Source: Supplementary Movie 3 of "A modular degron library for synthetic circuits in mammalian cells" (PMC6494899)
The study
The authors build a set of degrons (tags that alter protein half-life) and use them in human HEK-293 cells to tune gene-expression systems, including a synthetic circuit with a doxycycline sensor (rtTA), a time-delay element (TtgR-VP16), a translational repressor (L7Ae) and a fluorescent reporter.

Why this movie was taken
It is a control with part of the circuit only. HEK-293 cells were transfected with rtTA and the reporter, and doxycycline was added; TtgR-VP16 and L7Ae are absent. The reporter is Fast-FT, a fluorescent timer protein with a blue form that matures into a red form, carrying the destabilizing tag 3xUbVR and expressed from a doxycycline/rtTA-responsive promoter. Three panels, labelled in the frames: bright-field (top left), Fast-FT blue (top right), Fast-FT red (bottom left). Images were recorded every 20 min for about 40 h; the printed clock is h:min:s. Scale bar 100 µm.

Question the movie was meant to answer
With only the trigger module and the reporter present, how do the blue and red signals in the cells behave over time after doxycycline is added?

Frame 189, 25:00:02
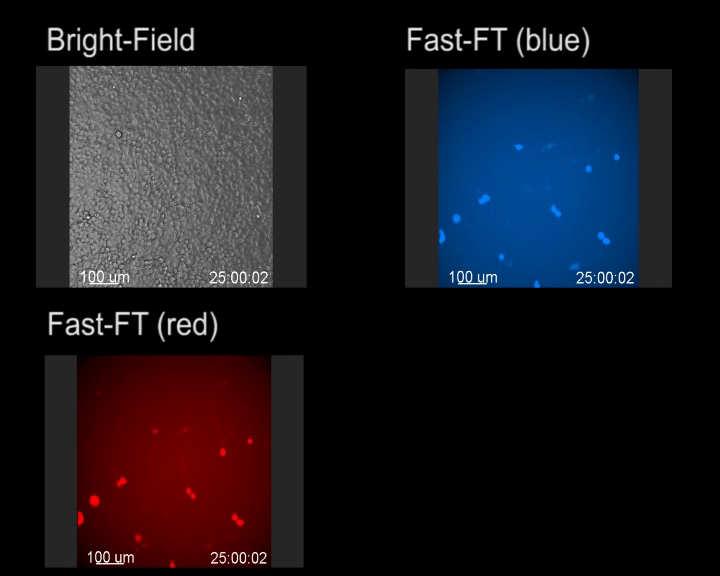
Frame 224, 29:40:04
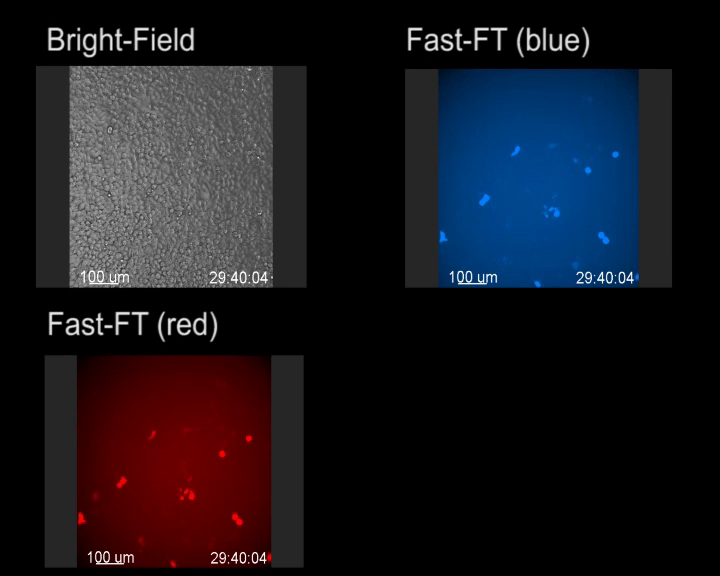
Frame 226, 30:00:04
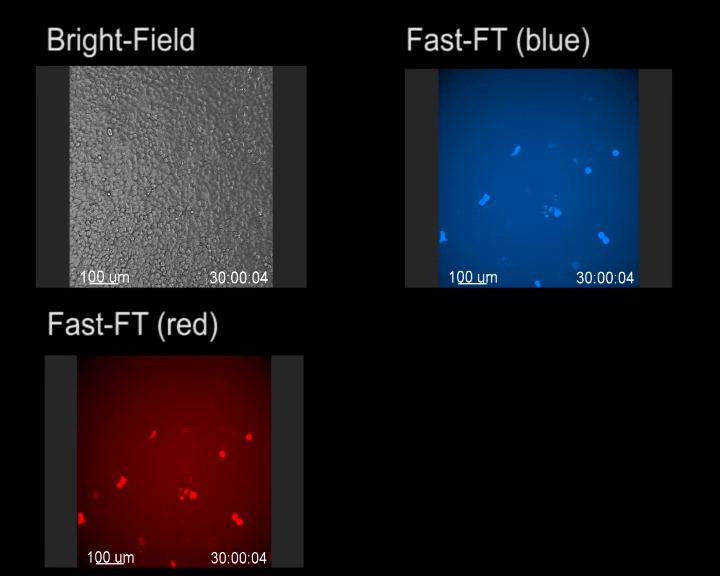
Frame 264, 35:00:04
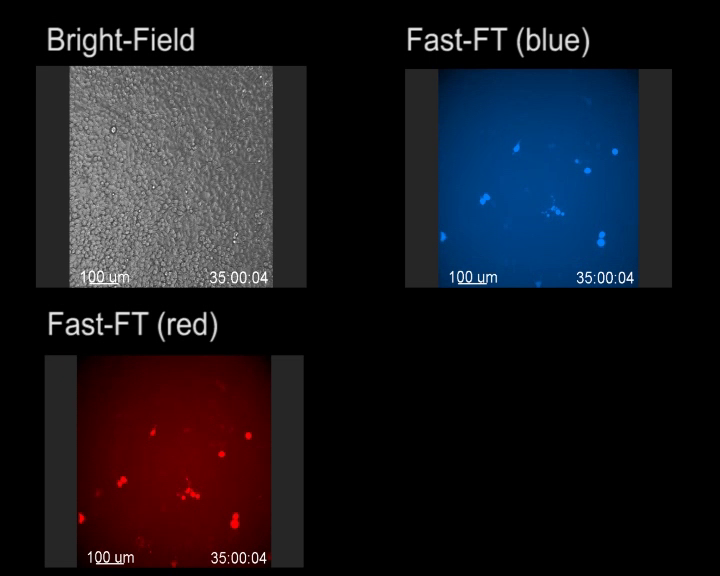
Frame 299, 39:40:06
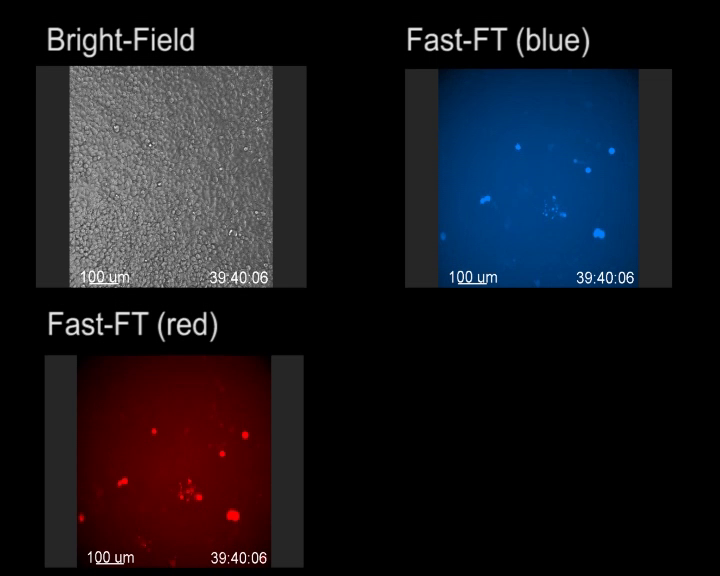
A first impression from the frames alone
Blue Fast-FT persists for about 13 h in fragments of dying cells. Seen: the upper central cell is a cluster of small bodies by about 26:40, a second body splits by about 31:20, and pieces are still clearly blue at 39:40. Established: the blue form is a transient intermediate that matures within hours at 37 °C, and 3xUbVR should shorten its life further. Fragments without synthesis should therefore lose blue early. Inference: the fragments may keep translating, maturation may stall (it needs oxidation), some blue molecules may be dead-end products, or the larger late pieces may come from cells that died more recently. Autofluorescence of dead material is a simpler alternative.

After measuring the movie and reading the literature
Dead-cell fragments stay blue for many hours
Three tracked pieces of broken-up cells, from two movies, kept the red form of a blue-to-red timer protein while their blue faded at very different speeds: one lost most of it within a day, one faded more slowly, and one barely changed over its last ten hours.

In this control movie HEK-293 cells make a degron-tagged timer protein that is first blue and later red. The first reader saw blue last about 13 h in fragments of dying cells and found that too long. What follows rests on 3 tracked pieces from 2 broken-up cells, in 2 of 4 movies, with no death marker and no translation block. Cause is therefore untested.

The fragments are real. The upper central cell blebs at 25:20-26:00 and is in pieces by 26:40-27:20; blue and red pieces remain at 39:40. One correction matters: the second central cell keeps one large bright body until about 38:40 and collapses by 39:00. Only the first cell's pieces support 13 h, and only one could be followed cleanly.

That piece drops to just over half its blue by 30 h, partly because it splits, then holds 0.84-0.91 of its value to 39.7 h. Its red rises by half by 33 h and then slips by about 15%.

Movie 4 offers a repeat. A cell breaks up at about 15-16 h. Piece A goes from 910 to 232 units of blue while red goes from 2,020 to 2,986. Piece b fades more slowly, with red about level. Piece A was nearly flat in blue over its first 8 h, then faded with a half-time of 7-9 h, so no piece follows one clean decay throughout. Its loss of blue shows the measurement can detect fading, and argues against autofluorescence and red leakage as main sources.

The expectation of early loss was too strict. Published half-maximal red for Fast-FT is about 7 h, and blue lymphocytes decline with a half-life near 4 h when translation is blocked, while red remains. Red kept for up to a day is more than the 5.4 h half-life of 3xUbVR-tTA-Dendra2 in living cells suggests. I infer, without a test, that synthesis and degradation largely stop and leftover blue matures.

Against that: only 1 of 3 pieces comes near the published rate overall, and the Movie 3 piece is far slower than the predicted 0.19-0.38 over its last 9.7 h. Slowed maturation, continued translation, merging debris or movie compression could account for it.

The passages and figures opened do not mention or plot fragments; Supplementary Fig. 10 shows one unfragmented cell. Three searches found no direct report. I score it low: mostly ordinary timer behaviour in dead cells.

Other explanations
1) Late blue from a cell that broke up recently. Seen for the large second body; the tracked Movie 3 piece dates from 26-27 h, so as a full account about 10%.

2) Autofluorescence. The pieces arise from a blue and red cell, and Movie 4 A loses most blue while staying red. No matched unlabelled dying cell was found, so the control was not run. A small floor is possible. About 7%.

3) Red-form leakage into blue. Movie 4 A ends at blue 13 with red 157, about 8%; the Movie 3 piece has 49 with 113. Display scales may differ. About 3%.

4) Continued translation in pieces. Not excluded; the early flat stretch of Movie 4 A and the flat Movie 3 piece would fit. Would need supply matched to loss. About 10%.

5) Slowed maturation, or a blue dead-end fraction. Fits the Movie 3 piece and partly Movie 4 b and the first 8 h of A; the later fall in A shows it is not general. About 15%; this is also the novel case.

All five and the best explanation sum to 100%. Separately, display compression, focus, neighbour halo or debris merging may produce the flat stretch in the Movie 3 piece (about 25%); a square-root scale and peak or summed measures did not remove it.

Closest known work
Nearest: PMC6080944 (opened), Tocky. In T and B cells given cycloheximide, the half-life of blue Timer-expressing cells is about 4 h and red is barely changed or slightly increased. Same: blue lost, red kept, when synthesis stops. Differs: living cells, no degron, counts of positive cells rather than fragments.

PMC8952768 (opened), mRubyFT: Fast-FT blue peaks at 0.25 h and red reaches half-maximum at about 7 h at 37 C; blue converts completely by oxidation. Differs: timer characterisation, not dying cells.

PMC3983045 (opened): extracellular microvesicles from coxsackievirus-infected cells carry matured red timer protein. Differs: green-to-red timer, infection; the passages read gave no per-particle kinetics.

PMC12464679, PMC11807314: abstracts only. Left as new: per-fragment blue and red traces for 3 pieces from 2 broken cells, and their unequal blue fading. Three targeted searches gave no direct match, weak evidence of absence.

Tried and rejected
First crop missed the cluster and was redone. The cluster-wide trace was not used for fragments, because the saturated second body dominates it. The body at (588,170) is flat in both colours but saturated and unbroken, so no rate was taken. Blue peaks in Movie 2 are the drawn circle. Bright field could not time deaths. Autofluorescence and leakage as main causes were checked only through Movie 4 A. A matched unlabelled dying-cell control was not run.

